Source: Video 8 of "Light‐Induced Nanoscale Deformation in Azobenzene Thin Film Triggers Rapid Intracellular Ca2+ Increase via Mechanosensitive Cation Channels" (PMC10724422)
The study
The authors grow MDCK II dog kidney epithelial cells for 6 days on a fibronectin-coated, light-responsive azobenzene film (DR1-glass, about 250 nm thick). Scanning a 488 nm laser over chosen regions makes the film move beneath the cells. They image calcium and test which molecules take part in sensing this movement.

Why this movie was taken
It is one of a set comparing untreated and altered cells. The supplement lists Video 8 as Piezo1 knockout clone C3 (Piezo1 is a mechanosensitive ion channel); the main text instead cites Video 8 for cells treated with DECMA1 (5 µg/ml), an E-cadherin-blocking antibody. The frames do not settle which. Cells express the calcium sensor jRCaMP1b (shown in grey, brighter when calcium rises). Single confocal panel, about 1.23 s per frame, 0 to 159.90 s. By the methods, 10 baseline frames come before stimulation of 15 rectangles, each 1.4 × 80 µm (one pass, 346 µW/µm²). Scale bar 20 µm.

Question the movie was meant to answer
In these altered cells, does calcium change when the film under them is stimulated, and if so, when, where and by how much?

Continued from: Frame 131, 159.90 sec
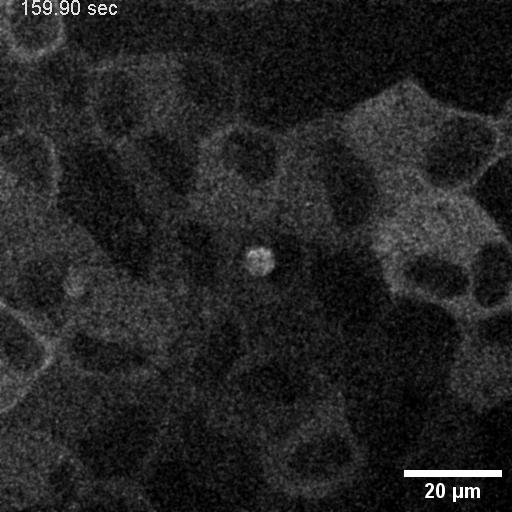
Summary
MDCK cells keep cytosolic calcium low by pumping it out and into ER stores. They grip the film through integrins and one another through E-cadherin, so membrane strain can open channels and release stored calcium. jRCaMP1b stayed near baseline through 11.07 s. At 12.30 s, the scheduled stimulus time, several touching cells rose together: a pair in the upper centre, the large cell beneath the right partner, and the bright right-hand cells. In the left partner the rise started along its lower side and filled the cell by 13.5 s. Responders to the lower left, beside the pair and beneath the lower right-hand cell joined or peaked by about 16 s, making about nine in all. The left cell had lost nine tenths of its rise by about 26 s; its right partner held a plateau until about 27 s and reached the same point at about 43 s. SERCA and plasma-membrane pumps probably cleared the calcium. No wave crossed into the lowest cells. Small, uncoordinated events followed: in the right-hand cells (about 32 s, 39 to 72 s, 90 s and 80 to 115 s) and briefly in other cells near 81, 111, 128 to 139 and 150 s. These are probably spontaneous, as in unstimulated MDCK sheets (PMC13244296).

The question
Partly answered. Calcium does change, from 12.30 s, over roughly two fifths of the field. Peak raw signal was about 3.5 and 3.3 times baseline in the left and right partners (a few pixels in the left reached the display limit), about 2.4 to 2.7 times in the cells beneath and in the main lower-left responder, 1.7 times in that responder's neighbour, and 1.5 and 1.3 times in the bright right-hand cells. Compare 11.07, 12.30, 13.53, 27.06 and 59.04 s. In the untreated movie of the same set (Supplemental Video 3), the first rise comes in the same frame, but the strongest cells still keep about 60% of it at 75 s, whereas here almost none is left by 50 s. So the altered cells start a response but do not sustain it; this is one movie of each, with unequal sensor expression. The stimulated rectangles are not marked, so "where" cannot be tied to film movement, and heating or membrane damage remains possible. Blue-light switching of the sensor is unlikely, since jRCaMP1b did not photoswitch in other work (PMC4846379). The frames cannot say which alteration this is, Piezo1 loss or E-cadherin blockade; the movie labelled DECMA1 (Supplemental Video 7) shows a similarly brief response.

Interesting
1. The two partners respond in the same frame, but their declines start about 13 to 14 s apart, and the right one also falls about half as fast (roughly 20 s against 10 s from nine tenths to one tenth of the rise). This difference is clear; its cause is not. Longer entry, more store release or slower pumping could explain it, with sensor saturation adding to the delay. Test with calcium-free medium, thapsigargin, an IP3-receptor blocker and a lower-affinity sensor.

2. The upper right-hand cell brightens again at the same patch of its upper edge near 55 to 60 s and 90 s, with a weaker rise in the rest of its cytoplasm, while its lower neighbour keeps a different rhythm. A fixed calcium release or entry site is likely; a local change in thickness is possible. Test with a calcium-insensitive reference protein, faster imaging, z-stacks and an IP3-receptor blocker, with an unstimulated sheet as control.

3. The small sphere lies within a dark, nucleus-sized area of its cell and does not follow its neighbours' calcium. It could be an engulfed fragment, an inclusion or sensor aggregate; identity is uncertain, its persistence clear. Test with membrane, DNA and lysosome dyes, z-stacks, and ionomycin to see whether its sensor responds.

